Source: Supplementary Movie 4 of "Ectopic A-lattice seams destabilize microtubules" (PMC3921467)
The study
The authors work with purified proteins, not cells. Most microtubules have one "A-lattice" seam in a tube otherwise built with B-lattice contacts. They make microtubules with extra A-lattice by assembling tubulin together with the fission yeast protein Mal3, remove the Mal3, and test how the lattice affects microtubule dynamics.

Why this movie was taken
It is part of the assay of dynamic microtubules grown from A-lattice-enriched seeds. The seed (green, epifluorescence) is Alexa-488-labelled pig brain tubulin stabilised with GMPCPP, a slowly hydrolysed GTP analogue, and co-assembled with full-length Mal3. It is fixed to the glass by anti-Alexa-488 antibodies. Unlabelled S. pombe tubulin (5.5 µM) and GTP were then added; microtubule growing from the seed appears grey in dark field and is attached only through the seed. A blue label was added by the authors. One panel; dynamics images were taken every 0.5 s at 25 °C. The printed clock is in minutes. Scale bar 5 µm.

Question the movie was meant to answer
How does the length of microtubule extending from an A-lattice-enriched seed change over time?

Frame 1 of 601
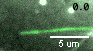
The system is a single microtubule rebuilt from purified parts. A GMPCPP-stabilised seed, made of pig tubulin co-assembled with Mal3 to enrich A-lattice contacts, is held to the glass by antibodies and acts as a template. Unlabelled fission yeast tubulin carrying GTP can add to its ends. In microtubules generally, GTP is hydrolysed after incorporation, so the new polymer becomes a strained GDP lattice protected by a GTP-rich cap. Losing the cap triggers catastrophe, with rapid shortening back toward the seed, which resists depolymerisation because its nucleotide is barely hydrolysed. B-lattice contacts pair like subunits laterally (α–α, β–β), whereas A-lattice contacts pair α with β, normally only at the seam. The experiment asks whether an extension templated by a seed with extra A-lattice contacts still grows and shrinks this way.

At time zero the Alexa-488 seed runs for at least 9 µm, with one end in view and the other reaching the edge of the field, where its true end cannot be judged. Its patchy label probably reflects uneven dye incorporation or joined seeds, and does not map the lattice type. I can't resolve any unlabelled extension beyond the visible end, so it is either absent or too short or faint to detect. The end's polarity is also unknown.

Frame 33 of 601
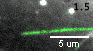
The microtubule end probably carries a very short extension at the outset and loses it within this interval. Faint dark-field polymer past the Alexa-488 label becomes clearer and its tip advances by roughly 0.1 µm during the first minute; between about 1.2 and 1.5 minutes the tip falls back by about 0.2 µm. A stub of about 0.3 µm remains, but it reaches no farther than the labelled tip did at the start, so it may simply be weakly labelled seed.

Slow gain followed by quick loss is what a tiny catastrophe would look like: the GTP cap fails and the few layers of GDP lattice peel back to the GMPCPP template. The change is close to the resolution limit, so this reading is tentative, and a tip moving out of focus could look similar. If it is right, this end already templates new lattice but cannot keep it. One such event cannot show that the A-lattice-rich template is responsible.

The seed itself persists, as expected for a GMPCPP lattice. Its label becomes grainier, with a thin spot in a stretch that was already dim. Bleaching and noise explain this better than severing, since the pieces stay aligned.

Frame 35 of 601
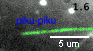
The microtubule end shows no resolvable change in length over these few seconds. The faint dark-field stub still reaches about 0.3 µm past the Alexa-488 label, and the small difference in its outline is within the noise. That does not rule out turnover: at growth rates of around a micrometre per minute or less, as is common in purified-tubulin assays, an end would gain only about 0.1 µm in this time, below what dark field resolves here.

The authors now add "piku-piku", Japanese for twitching, beside this end. They probably mean small, repeated movements or length changes at the tip, which makes a short dynamic extension more plausible than before, although weakly labelled seed remains possible. If so, tubulin may be adding in short bursts and falling off before a lasting GTP cap forms. Bending of a free tip could also look like twitching, and these two frames cannot separate the two.

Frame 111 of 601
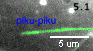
The microtubule still makes no lasting extension in the 3.5 minutes since the last note. The faint stub stays within about 0.3 µm of the Alexa-488 label, and its small changes in outline are no larger than the noise. An end growing steadily at even 0.3 µm per minute would have added about 1 µm by now, so sustained elongation at that rate is ruled out. Short additions lost within seconds could still be missed, so the authors' "twitching" label is neither confirmed nor excluded.

Tubulin is probably either failing to establish new lattice on this end or falling off again while the extension is tiny. The A-lattice-rich template could cause that, but so could a slow-growing minus end or an end obstructed by the glass or antibodies.

The seed keeps its length and alignment. The thin spot in its label fills and fades from time to time, which further supports noise over severing.

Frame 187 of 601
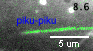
The microtubule still builds no lasting extension, but its end probably gives up and regains a trace of polymer. Between about 7.4 and 7.8 minutes the dark-field tip draws back by roughly 0.15 µm, and by 8.0 it is back where it was. At 8.6 minutes it ends where it did at 5.1, with the same faint stub, about 0.3 µm, beyond the Alexa-488 label. The stub also looks clearer at times because the label over it dims, so that alone would not count as growth. With so much time elapsed, even steady elongation near 0.1 µm per minute should have become noticeable.

A simple start-up delay is therefore becoming less likely. Tubulin probably adds a few layers and loses them before a protective GTP cap builds up, and repeated small losses and gains like this may be what the authors' "twitching" label describes. Extra A-lattice contacts could favour that, but a minus end or too little active tubulin would look similar without a control seed.

The seed stays intact. A new gap in its label is probably noise, since both sides remain aligned.

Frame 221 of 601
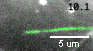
The microtubule end loses length here, and the loss probably includes the last stretch of the labelled seed as well as any new lattice. The dark-field tip holds until about 8.9 minutes, then falls back by roughly 0.4 µm within about 15 seconds. A small regrowth of perhaps 0.1–0.15 µm shows near 9.6 and is gone by 10.0. The labelled end also recedes by about 0.3 µm over these minutes, in several successive exposures of the label, while the label farther along the seed keeps its pattern and nearly all of its brightness.

A drop this fast fits a tiny catastrophe, in which GDP lattice peels back until it meets GMPCPP lattice. It is too fast for ordinary loss of subunits from a GMPCPP seed: diluted GMPCPP brain microtubules shrink at less than 1 nm per second (PMC4749977), which is under 0.02 µm in 15 seconds. If the labelled tip really was lost, it probably broke away or frayed rather than dissolving subunit by subunit. Even bleaching cannot by itself explain a retreat confined to the tip, and sliding would have carried the whole label pattern with it, but a locally sparse label dropping below detection remains possible.

The authors' "piku-piku" label goes just before the end of this interval. The rest of the seed endures.

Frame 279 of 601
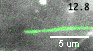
The microtubule now goes through a resolvable cycle of growth and loss, the clearest dynamic instability so far. Unlabelled tubulin adds steadily from about 10.7 minutes, carrying the dark-field tip outward by about 0.5–0.6 µm by 12.4, at roughly 0.3 µm per minute. The tip then lies nearly 1 µm past the Alexa-488 label, but the innermost few tenths of that were there before growth began. Shortening starts at about 12.5, and by 12.8 the tip is back at its starting point, so the extension was lost at close to 2 µm per minute. Dark-field contrast is poorer at 12.8, so a faint remnant could be hidden.

Slow growth followed by faster loss fits a GTP cap that held for nearly two minutes and then failed, letting GDP lattice peel back to the GMPCPP seed. The blocked end I suggested earlier now looks wrong: this template supports elongation, but the extension is lost while still short. Extra A-lattice contacts might destabilise it, though minus-end growth or low tubulin concentration could also keep it short.

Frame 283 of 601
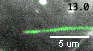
The microtubule has probably just begun to regrow, though these roughly 11 seconds could also show a short remnant of its last extension. At 12.8 and 12.9 minutes the tip sits at, or just beyond, the seed end. By 13.0 the faint dark-field tip lies perhaps 0.1 µm farther out. At the earlier growth rate of about 0.3 µm per minute, tubulin would add only about 0.05 µm in this time. Because the background also darkens, some of the stub was probably already there but hidden.

A remnant would mean that shortening stopped just before the seed, whereas regrowth would mean that the exposed GMPCPP end can template new lattice almost at once. In either case no longer extension has formed, and nothing here distinguishes an effect of A-lattice contacts from minus-end growth or low tubulin. The same exposure of the Alexa-488 label is shown throughout these frames, so it gives no new information about the seed.

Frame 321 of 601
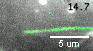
The microtubule completes another short cycle of growth and loss, so the seed end keeps templating new lattice but cannot hold it. Unlabelled tubulin adds steadily through this interval until 13.8 minutes, when the dark-field tip lies about 0.3–0.35 µm beyond where it was at the last loss, a rate near 0.4 µm per minute. The extension gains nothing more by 14.2, and by 14.4 it has fallen back by about 0.3 µm to or near the seed end; no regrowth is seen by 14.7. The background brightens as the extension disappears, so a faint remnant could be hidden.

Growth over most of a minute, a pause, then loss within some 20 seconds fits a GTP cap that thins as addition slows, then fails. The GMPCPP seed again stops, or nearly stops, the shortening. Growth followed the previous loss almost at once, so a long delay is not obligatory here and early catastrophe is what keeps the extension short. Extra A-lattice contacts could promote that, but end polarity and low tubulin remain alternatives.

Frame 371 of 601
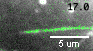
The seed end is templating a new extension, after a spell of nearly two minutes in which it built no visible new lattice. From 14.7 to 16.2 minutes the microtubule ends at, or very near, the seed end. Unlabelled tubulin then adds quickly: the dark-field tip advances by about 0.3–0.4 µm between 16.3 and 16.7, and by about 0.5 µm in all by 17.0. Averaged over that time the rate is about 0.7 µm per minute, somewhat faster than the earlier growth phases, so elongation works well for this end once it starts.

The wait shows that start-up delay can still limit this end, alongside early catastrophe. Probably the first subunits repeatedly fall off before enough neighbouring protofilaments are filled to support a GTP cap, although extensions lasting only seconds could have been missed. Extra A-lattice contacts might make that first layer harder to establish, but low tubulin or minus-end growth would also fit. No shortening has begun by 17.0.

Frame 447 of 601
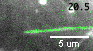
The seed end completes its longest growth episode so far, then loses it. Unlabelled tubulin keeps adding after 17.0 minutes, carrying the dark-field tip to about 0.75–0.8 µm beyond its resting position by 17.7–18.1, with little gained near the end. The microtubule then shortens abruptly: nearly all of the extension goes between 18.2 and 18.5 minutes, about 2 µm per minute, several times faster than it grew. A GTP cap probably lasted about two minutes, then failed, letting GDP lattice peel back to or near the GMPCPP seed.

The tip then rests at the seed end, apart from a small gain of perhaps 0.15–0.2 µm at about 20.0–20.2 minutes that is gone by 20.5. This looks like brief, failed regrowth, but it is close to the detection limit. No lasting extension forms for two minutes, much like the earlier wait after catastrophe, so re-establishing growth can be difficult. An A-lattice effect still cannot be separated from end polarity or low tubulin.

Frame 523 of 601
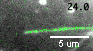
The seed end completes another clear cycle of growth and catastrophe, comparable with the earlier ones. After a momentary gain of about 0.2 µm near 21.1 minutes that is quickly lost, unlabelled tubulin adds steadily from about 21.5. By 22.5 the dark-field tip lies about 0.5 µm beyond its resting position, so it grew at about 0.5 µm per minute. By 22.8 it is back at or near the seed end, a loss at roughly 2 µm per minute. A smaller gain of 0.1–0.2 µm follows by 23.5 and has gone by 23.7; little or nothing shows beyond the seed at 24.0.

The wait from the last large loss to this growth phase was about three minutes, broken only by failed starts. Tubulin is therefore still active late in the recording, which weakens loss of active tubulin as the reason extensions stay short. A GTP cap probably held for about a minute before failing. An A-lattice-rich template could favour such early failure, as could low tubulin or minus-end growth. Most of the GMPCPP seed still endures.

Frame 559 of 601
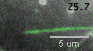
The seed end builds and loses one more extension. The dark-field tip lies farthest back at about 24.3 minutes, then moves outward, slowly at first and faster after 25.0, gaining about 0.4 µm by 25.4. It holds until about 25.6 and has lost most of that gain by 25.7, so shortening again takes only seconds. The stub looks longer still against the current Alexa-488 label, because the label over the last stretch of seed is faint in this exposure; I therefore measure from the earlier dark-field tip.

Tubulin probably filled enough protofilaments to support a GTP cap for about a minute, after which the cap failed and GDP lattice peeled back toward the seed. Growth began again about half a minute after the last small extension was lost, so waits at this end vary widely. An A-lattice template or minus-end growth could each explain why the extension is lost so early. Further seed loss is not clear, since dark-field polymer persists where the label has faded.

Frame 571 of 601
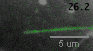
The seed end finishes losing its last extension and then holds little or no new lattice for the rest of this half minute. By 25.8 minutes the dark-field tip is back at its resting position, and it moves out by no more than about 0.1 µm by 26.2. The Alexa-488 signal again reaches close to the tip of the dark-field polymer at 25.9 and stays there. The incoming tubulin is unlabelled, so new growth cannot carry the label outward. The innermost few tenths of a micrometre that looked grey at 25.7 are therefore most likely sparsely labelled seed whose signal had dropped into the noise.

Sparse label of this kind can mimic a stub of about 0.3 µm, so changes in the dark-field tip are safer evidence of growth and loss than distance from the label. Tubulin may still add and fall off below the resolution limit, and the dimming image could hide a very short stub. The GMPCPP end has again survived the shortening of the GDP lattice, which leaves it free to template another attempt.

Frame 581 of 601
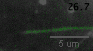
The seed end has begun to add unlabelled tubulin again. At 26.2 minutes the dark-field polymer and the Alexa-488 label end almost together. The dark-field tip then moves outward through 26.5, and by 26.7 lies about 0.3 µm beyond its earlier position. I measure from the old polymer tip because the label boundary is too noisy: the label at 26.5 and 26.7 is the same exposure, so its outline is not repeated evidence about the seed.

A gain of this size in about half a minute is around 0.6 µm per minute, within the range of the earlier growth phases, so a new layer is probably building a GTP cap. Growth restarted within half a minute of the last loss. No shortening is resolved yet, and the GMPCPP seed otherwise persists.

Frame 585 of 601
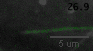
The seed end keeps its new stub and is probably still adding unlabelled tubulin, though 11 seconds is too short to resolve a growth rate. The faint dark-field polymer becomes more continuous and now extends about 0.5 µm past the Alexa-488 label, with its outer limit advancing by perhaps 0.1 µm at most. The earlier rate of about 0.5 µm per minute would give a similar gain, but the darkening background could also make existing polymer easier to see. The label's noise pattern is unchanged, so a retreating label does not explain the clearer stub, although its innermost 0.2–0.3 µm may still be sparsely labelled seed.

Because the stub has now lasted from 26.5 to 26.9 minutes, a real extension is likelier than when I first noted it. Enough protofilaments have probably been filled to keep a small GTP cap for now. No catastrophe is visible, and the GMPCPP seed is unchanged.

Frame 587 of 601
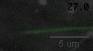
The seed end keeps its short extension, with no resolvable growth or shortening over these roughly six seconds. Unlabelled polymer still reaches about 0.5–0.7 µm past the Alexa-488 label. Any advance of its faint outer limit is 0.1 µm or less, and at the earlier rate of about 0.5 µm per minute tubulin would add only about 0.05 µm in this time.

The stub remains visible although the background has brightened, which weakens my concern that a darkening background alone made it appear. Part of it next to the label may still be sparsely labelled seed, but the outer part is probably new lattice.

The extension has not undergone catastrophe: the earlier losses, at more than 1 µm per minute, would have removed at least 0.1 µm. A small GTP cap therefore probably still protects the tip, although a brief pause would look the same.

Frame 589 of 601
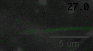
The seed end keeps its short extension for another six seconds or so, with neither growth nor catastrophe resolved. The unlabelled polymer still reaches roughly 0.5–0.6 µm past the Alexa-488 label, and its faint outer limit has moved by no more than the noise, though a brighter, hazier background now makes that limit harder to place. Growth at the earlier 0.5 µm per minute would add only about 0.05 µm here, so slow addition and a pause look alike.

The label's noise pattern has changed, yet its boundary lies within about 0.1 µm of where it was. This second view of the seed's end supports reading the outer stub as new lattice, probably still held by a small GTP cap.

The label over the last couple of micrometres of seed looks sparser, but dark-field polymer continues through it, so noise or bleaching is likelier than loss of GMPCPP lattice.

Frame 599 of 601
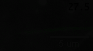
The seed end has probably kept its short extension to the end of the movie, with neither clear growth nor catastrophe over this half minute. A faint trace of unlabelled polymer still reaches about 0.4–0.6 µm past the Alexa-488 label. Growth at 0.5 µm per minute would have added about 0.25 µm, but any advance is nearer 0.05 µm, so tubulin addition has probably slowed or paused, though a gain could be lost in the very dim image. Shortening at the earlier rates would have removed all of it, so a small GTP cap may still be holding. The scale bar fades too, so the dimming is editing, and it may also explain the sparser label I attributed to noise or bleaching at 27.0.

Across 27.5 minutes, this end grew and was lost repeatedly: five clear cycles since 10.7 minutes, with smaller gains and losses between them, and a sixth extension at the end. None carried the tip more than about 0.8 µm beyond its resting position, while most of the GMPCPP seed endured. Whether A-lattice contacts limit growth needs control seeds and known end polarity.

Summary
A GMPCPP seed, fixed to the glass, templates unlabelled fission yeast tubulin at its visible end. New lattice probably survives only while a GTP cap protects it. During the first 9 minutes the end probably made only tiny gains and losses (about 0.2 µm lost by 1.5 minutes, a brief retreat at 7.4–7.8), then fell back by about 0.4 µm at 9.0. Five clear cycles followed, measured as movement of the dark-field tip: 0.5–0.6 µm gained from 10.7 to 12.4 minutes and lost by 12.8; about 0.35 µm by 13.8, lost by 14.4; 0.75–0.8 µm from 16.3 to 18.1, lost by 18.5; 0.5 µm from 21.5 to 22.5, lost by 22.8; and 0.4 µm from 24.3 to 25.4, lost by 25.8. A sixth extension grew from 26.2 and was probably kept to 27.5. Growth averaged about 0.3–0.7 µm per minute; the larger losses ran near 2 µm per minute. Shortening stopped at or near the seed each time. Distances from the label were less reliable, because sparse label can mimic a short stub and each label exposure is held for about half a minute.

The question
The extension repeatedly grows slowly, shortens several times faster and returns to or near the seed, never carrying the tip more than about 0.8 µm out. Frames 221–279, 279–321, 353–405, 469–497 and 529–563 show the cycles. The movie answers the descriptive question well after 10 minutes, and less well before, when changes are near the resolution limit. It shows one end of one seed, with unknown polarity. In the companion Movie 3, the arrowed end of the A-lattice-enriched microtubule cycles in the same way, collapsing roughly ten times while the arrowed end of its B-lattice partner collapses about three times and grows to roughly twice the length, at similar growth rates. That fits early catastrophe rather than slow growth on A-lattice templates, but it is one pair. Cause remains open: a later study of S. pombe microtubules found no evidence that Mal3 creates extra seams (PMC5727398), and drug-induced mismatch in protofilament number also promotes catastrophe (PMC8713758). "Piku-piku" is shown from 1.6 to 10.0 minutes, over the smallest changes; seconds-scale twitching could not be confirmed.

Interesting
1. The end restarted almost at once after some losses, yet waited about two and three minutes after others, with failed starts in between. Establishing the first layer may be a separate barrier from elongation. I am fairly sure the waits vary, but not why. Measure waiting times on many polarity-marked seeds of both lattice types, across tubulin concentrations.

2. Two extensions gained little before being lost (13.8–14.2 and 17.7–18.2 minutes). Slowing addition could thin the cap, or growing tips could become tapered. Confidence is low to moderate. Track tips at the full 0.5-second rate and use a GTP-state marker or cryo-electron microscopy, checking that any marker does not alter stability.

3. The labelled end receded by about 0.3 µm between 8 and 10 minutes and did not recover, and the dark-field resting position moved back by a similar amount, while beads stayed put and the label pattern did not slide. Loss of the seed's tip is the simplest reading, with moderate confidence; locally sparse label is the alternative. Image seeds without free tubulin, with constant exposure, to see whether A-lattice-enriched GMPCPP ends fray.

